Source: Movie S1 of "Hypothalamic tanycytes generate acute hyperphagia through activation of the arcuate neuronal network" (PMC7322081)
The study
Tanycytes are glial cells that line the third ventricle, contact the cerebrospinal fluid and send a single process into the hypothalamic tissue. The authors stimulate them in acute mouse brain slices and in living mice, and test for effects on neighbouring cells, arcuate neurons and feeding.

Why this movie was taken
It belongs to the first experiments (Fig. 1), on calcium signalling when one tanycyte is stimulated. A 300 µm coronal hypothalamic slice (probably wild-type, no virus) was loaded with the calcium indicator Rhod-2 AM, brighter when calcium rises, and imaged by multiphoton microscopy. A small region of one tanycyte was scanned for a few seconds with a second infrared laser (720-730 nm); which cell and when are not marked. Rhod-2 also loads small cells deeper in the tissue, presumed astrocytes. Single pseudocolour panel; no colour key, apparently blue low to red high. No clock or scale bar; frame interval not stated. The text mentions a 110 × 110 µm field, not confirmed for this movie.

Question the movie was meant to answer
Does calcium change in the stimulated tanycyte or in any other cells, and if so where and when?

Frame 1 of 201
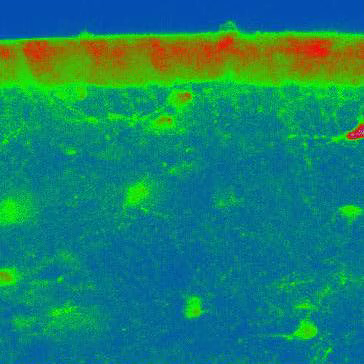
Tanycytes form a tightly packed wall between the cerebrospinal fluid of the third ventricle and the hypothalamus. Their cell bodies make up the continuous, strongly Rhod-2-loaded band, with the dark ventricle on one side and sparsely loaded tissue on the other. Each normally sends one long process into that tissue, though I cannot follow one clearly here. From other work, tanycytes can release ATP that carries calcium waves between them through P2Y1 receptors [PMC5363357], and connexin 43 gap junctions couple them to each other and to nearby astrocytes [PMC6275304]. A rise in one cell could therefore spread to its neighbours, and stimulating a single tanycyte tests whether it does.

Beneath the layer lie scattered small cells, some with fine processes, presumably astrocytes. Two sit close under the tanycytes, one above the other, and a third touches the underside of the layer some distance along it; all are within easy reach of a released transmitter or direct contact. The third could also be a displaced tanycyte body.

The slice appears to be at rest: no focus of raised calcium with a graded surround marks a stimulated cell. Rhod-2 signal is patchy along the band, but in a single-wavelength dye that could reflect uneven loading or crowded cell bodies as much as calcium, so only change over time will be informative. One deep cell is exceptionally bright, perhaps calcium-overloaded through slicing damage or simply heavily loaded. Small tufts on the ventricular face are probably apical protrusions or cilia.

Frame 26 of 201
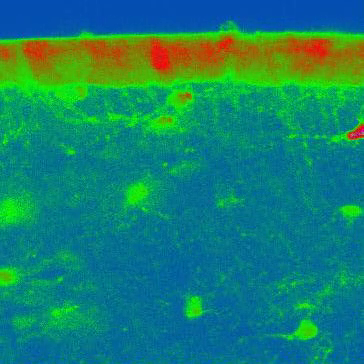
One tanycyte has been hit and has raised its calcium. For twenty frames the layer is quiet; at frame 21 the body of one cell, in the middle of the layer, abruptly loses Rhod-2 signal while its ventricular tip stays bright. By frame 22 the loss has reversed, and by frame 26 the same cell stands well above its starting level. The dip is confined to this one body, so it probably marks the stimulating laser, which would bleach some dye as it scans; that makes this the likely target and a spontaneous transient unlikely.

The source of calcium is not shown: focused infrared light might release it from internal stores or let it enter through a briefly disturbed membrane. The rise fills most of the cell body. The adjoining cell on the side nearer the larger apical tuft starts to lift only at about frames 25-26, three to four frames later, so the target still responds almost alone. Calcium itself is heavily buffered and travels poorly between cells, so spread would more likely use IP3 through gap junctions or released ATP.

The two presumed astrocytes just beneath show no step at this time. The upper one has been brightening very slowly since frame 1, before the stimulus, so that creep is not an answer to it.

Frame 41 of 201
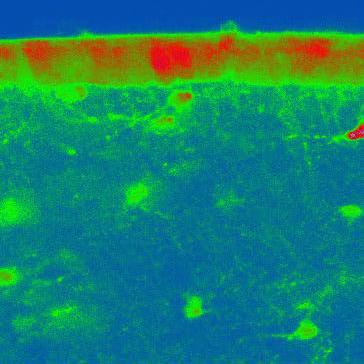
The response has left the first tanycyte in two directions: into its neighbour in the layer and, abruptly, into a small cell beneath it. The first cell keeps rising to about its maximum, and its signal extends to the tissue side, where its process should begin. The adjoining cell, on the side nearer the larger apical tuft, climbs steadily through the interval and reaches half its eventual rise at about frame 38.

At frame 27, only six frames after the likely stimulus, the presumed astrocyte touching the underside of the layer brightens in a single step and stays raised. It lies about four tanycyte widths along the layer, on the first cell's other side, and the tanycytes between them show only a faint simultaneous rise. The signal may therefore have reached it by a route poorly visible with Rhod-2: gap junctions with tanycytes, which do couple to parenchymal astrocytes [PMC6275304], fine processes, or released ATP. A coincident spontaneous event cannot be excluded from one trial.

The first cell does not dim as the second rises, so calcium is not simply leaking across and being diluted; a messenger triggering the neighbour's own release fits better. The territory on the first cell's other side is only slightly raised. The two presumed astrocytes directly beneath, though nearer, show no comparable step, so distance alone does not decide which cells respond.

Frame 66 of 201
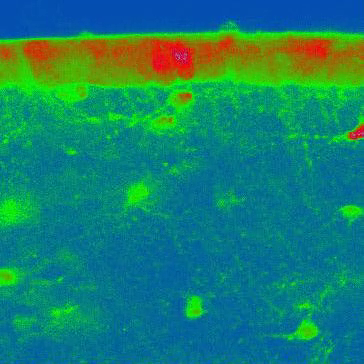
The second tanycyte has overtaken the first and become the strongest responder, which supports it releasing or admitting calcium of its own: calcium passively running down from the first cell could not lift it higher, although uneven Rhod-2 loading makes the comparison approximate. Its rise is fast early on, spreads to the tissue-side end of the cell body, then flattens. The hottest patch is in mid-body.

The first tanycyte has slipped from its maximum in mid-body, while its tissue-side end holds. Pumps are probably beginning to return calcium to the stores and out of the cell while the second cell's response persists.

The adjoining tanycyte territory on the first cell's other side now brightens steadily through the interval, strongest toward its tissue-side end and weaker toward the ventricle. The earlier one-sided response therefore reflects a delay rather than absent coupling. A tissue-side start would suit a signal arriving where processes and lateral contacts begin, although nearness to the first cell's widest part could also explain it.

The presumed astrocyte that stepped up against the underside of the layer has stopped rising and begins to recover slowly. The upper of the two cells directly beneath keeps its slow creep, no faster than before the stimulus; the lower one is essentially flat.

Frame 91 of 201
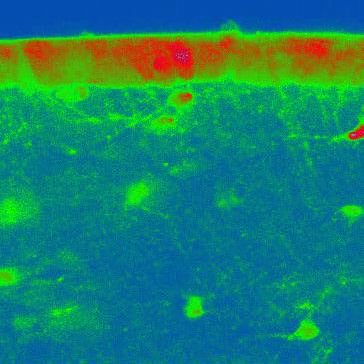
The calcium response is now building along the tanycyte layer on the first cell's other side, confirming that this side was delayed rather than uncoupled. The adjoining tanycyte territory climbs steadily to nearly its full rise, down to its tapered tissue-side end, and a slight rise creeps further along the ventricular part of the layer. The territory beyond the second tanycyte does not change; it had shown only a faint lift soon after the stimulus.

This late cell is slow but not weak: at its tissue-side end it gains about as much Rhod-2 signal as the second tanycyte did at its own. That argues against calcium merely thinning out with distance. More probably a declining messenger such as IP3 or ATP takes longer to reach threshold there, after which the cell releases calcium of its own, though unequal loading makes the sizes approximate.

The first tanycyte recovers slowly, most clearly around mid-body and toward the ventricle, leaving a rounded bright spot in mid-body that is probably its nucleus. The second tanycyte stays on a plateau. The presumed astrocyte against the underside of the layer is recovering slowly. The upper cell of the pair directly beneath is still creeping brighter at or below its pre-stimulus pace, and the lower one is unchanged.

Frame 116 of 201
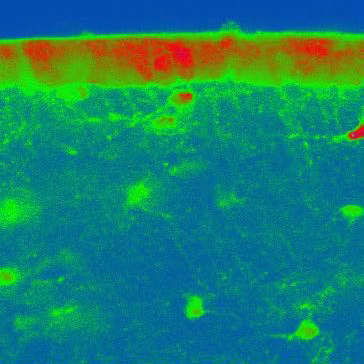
The first two tanycytes have moved into recovery while the late territory is still reaching its peak. The second tanycyte declines steadily from the start of the interval, most in its mid-body patch, though it remains the strongest responder. Distant bright patches in the layer hold their level, so this is more likely calcium clearance than dye bleaching.

The first tanycyte is further along, as expected from its earlier start. The cytoplasm toward the ventricle dims more than the rounded mid-body spot, which now stands inside a darker rim and looks like a nucleus.

The territory on the first cell's other side gains a little more signal and levels off, and the faint rise beyond it also edges up. The response here lasts longer than in the first two cells, perhaps because the messenger arrives slowly and stays near threshold, or because this cell pumps calcium out more slowly. No new cell joins.

The presumed astrocyte against the underside of the layer has lost nearly half of its rise. The upper cell of the pair directly beneath has become visibly brighter, but it has crept upward since before the stimulus, so slow focus drift or a slow change of its own explains this at least as well as a tanycyte signal.

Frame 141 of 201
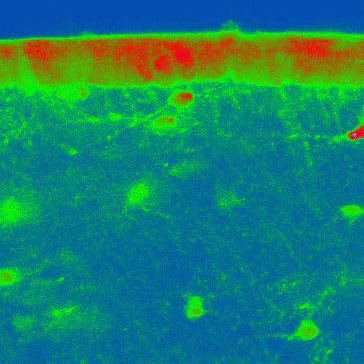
The first two tanycytes are still clearing calcium, slowly and without any second wave, while the late territory stays on its plateau. The second tanycyte fades gradually along its whole body. Mid-body keeps the strongest signal, and its tissue-side end remains above its starting level.

In the first tanycyte, the rounded mid-body spot loses only a little signal. The cytoplasm on its ventricular side returns to its starting level, so the presumed nucleus stands out mainly because the cytoplasm there has emptied. Toward the tissue side, cytoplasm and spot decline at similar rates, which gives no clear sign of calcium being trapped in the nucleus.

The territory on the first cell's other side keeps almost all of its rise, from its ventricular part to the tapered tissue-side end. Recovery has thus not spread along the layer with the response: each cell follows its own time course.

The slow decline suggests that pumping is partly offset by lingering release or entry, although Rhod-2's own buffering would also prolong it. No further tanycyte joins. The presumed astrocyte against the underside of the layer continues to recover, and the upper cell of the pair directly beneath has stopped brightening and stays at its raised level.

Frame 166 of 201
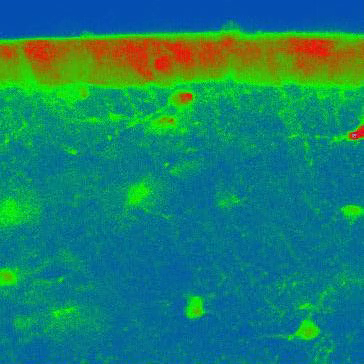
The second tanycyte is still clearing calcium, so the two central cells are converging. Its mid-body signal falls to a patchy area, no longer clearly above that of the first cell, while distant bright patches in the layer hold their level, which again argues for calcium removal over bleaching.

The first tanycyte changes little. Its mid-body spot remains a sharply rounded disc and declines only slowly, while the cytoplasm on its ventricular side has slipped just below its level before the stimulus. That part overlaps the place where signal was lost at frame 21, so lasting dye loss from the laser is a likely reason, with a fall in resting calcium as an alternative. The disc is probably the nucleus, but slowly cleared calcium and brighter Rhod-2 there look the same in a single-wavelength dye.

The territory on the first cell's other side keeps its signal down to the tapered tissue-side end, with at most the start of a decline, so its recovery is far behind that of the first two cells.

No further tanycyte joins. The presumed astrocyte against the underside of the layer has lost most of its rise. The upper cell of the pair directly beneath holds its raised level, and the lower one is nearly unchanged.

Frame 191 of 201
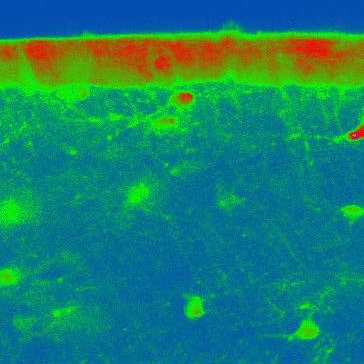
The tanycytes are still clearing the calcium they raised, and the late-responding territory on the first cell's other side is now visibly recovering too. Its Rhod-2 signal falls along the whole body, most clearly at the tapered tissue-side end, where about a fifth of the remaining rise is lost. It had held a plateau for some fifty frames first, so its delay in starting is matched by a delay in recovering.

The second tanycyte fades gradually until it barely stands out from its ventricular-side surroundings. The first cell's presumed nucleus remains the strongest spot in this part of the layer, but it too declines slowly, in step with the cytoplasm on its tissue side. The cytoplasm on its ventricular side is now clearly below its starting level.

Responding cells dim while distant bright patches hold, so pumps are probably still returning calcium to the stores and out of the cells faster than it enters. No new tanycyte joins.

The presumed astrocyte against the underside of the layer is close to its resting level. The upper cell of the pair directly beneath stays raised without the step and decay that a response to the stimulus would be expected to show. Released ATP could still act on cells or processes poorly loaded with Rhod-2.

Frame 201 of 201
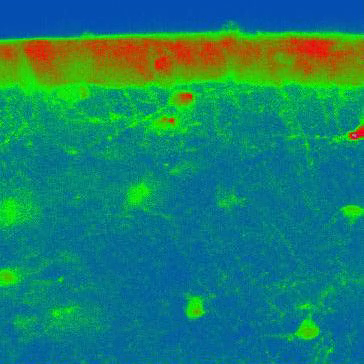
The tanycytes show no new event: their calcium response is in a slow tail, with the late territory on the first cell's other side still declining slightly. It keeps about two-thirds of its rise at the tissue-side end, whereas the second tanycyte has kept only about a quarter. The first cell's presumed nucleus remains a rounded bright spot above dimmer cytoplasm.

The lower of the two presumed astrocytes directly beneath brightens in the last frame only. A single frame cannot show whether this is the start of a calcium rise, and other parts of the image also jump there, so I do not count it as a response.

Over the whole movie, one tanycyte's rise was followed by a rise in its neighbour, a step in one small cell under the layer six frames after the likely stimulus, and a slow, long-lasting rise in the tanycyte territory on the other side. That sequence fits a messenger passing between cells, but cannot separate gap-junctional IP3 from released ATP; blocking each route would be needed.

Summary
Tanycytes form a packed layer between cerebrospinal fluid and hypothalamus, and a calcium rise in one is followed by rises in its neighbours and in at least one small cell beneath. There is no clock, so times are frame numbers. After twenty quiet frames, one cell body briefly lost Rhod-2 signal at frame 21, probably the mark of the laser, and rose from frame 22. The adjoining cell began at about frame 25 and overtook it before frame 66, so it probably released or admitted its own calcium. A presumed astrocyte touching the underside of the layer, about four cell widths away, stepped up at frame 27. The tanycyte territory on the first cell's other side rose slowly from about frame 30-45 to a peak between about frames 120 and 155. At its tissue-side end it gained about as much as the second cell, so it was slow but not weak. A messenger such as IP3 through gap junctions or released ATP fits this better than calcium diffusing between cells.

The first cell declined from about frame 41 and the second from about frame 91. The late territory held its plateau until about frame 166 and was still well raised at the end. Distant tanycytes held their signal, so calcium clearance explains the declines better than general bleaching.

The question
Yes: calcium rises in the probable target (frame 22), the second tanycyte (frame 25), one presumed astrocyte beneath the layer (frame 27), then the tanycyte territory on the other side, with recovery at different speeds. The frame-21 dip makes the target fairly sure, although it is not marked. The response does not stay within the layer, but with one trial and no unstimulated control a coincident event in the small cell cannot be excluded. The two presumed astrocytes directly beneath gave no clear response: the upper one brightened slowly, but had begun before the stimulus. The movie does not identify the messenger.

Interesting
1. The small cell beneath the layer responded within six frames, in one step, while the tanycytes between it and the target rose only faintly and two nearer cells gave no step. A gap-junction route is plausible, because tanycytes couple to parenchymal astrocytes [PMC6275304], and so is released ATP. I am sure of the step, less sure of its cause and of the cell's identity. Repeated trials, an astrocyte-specific calcium sensor, and separate block of gap junctions and ATP receptors would test it.

2. The two sides of the target differ in timing rather than size: the second tanycyte reached half its rise by about frame 38, the opposite territory only at about frames 63-71, and it kept its calcium much longer. Coupling, receptor sensitivity or pumping may differ between neighbours. I am fairly sure of the timing; uneven loading and the display scale make amplitudes approximate.

3. The first tanycyte's ventricular-side cytoplasm ends dimmer than before the stimulus, overlapping the place of the frame-21 dip, around a persistent disc that is probably the nucleus. Laser bleaching or dye leakage is likely; a lower resting calcium is possible. A ratiometric indicator, a nuclear stain and a membrane-impermeant dye would separate these.

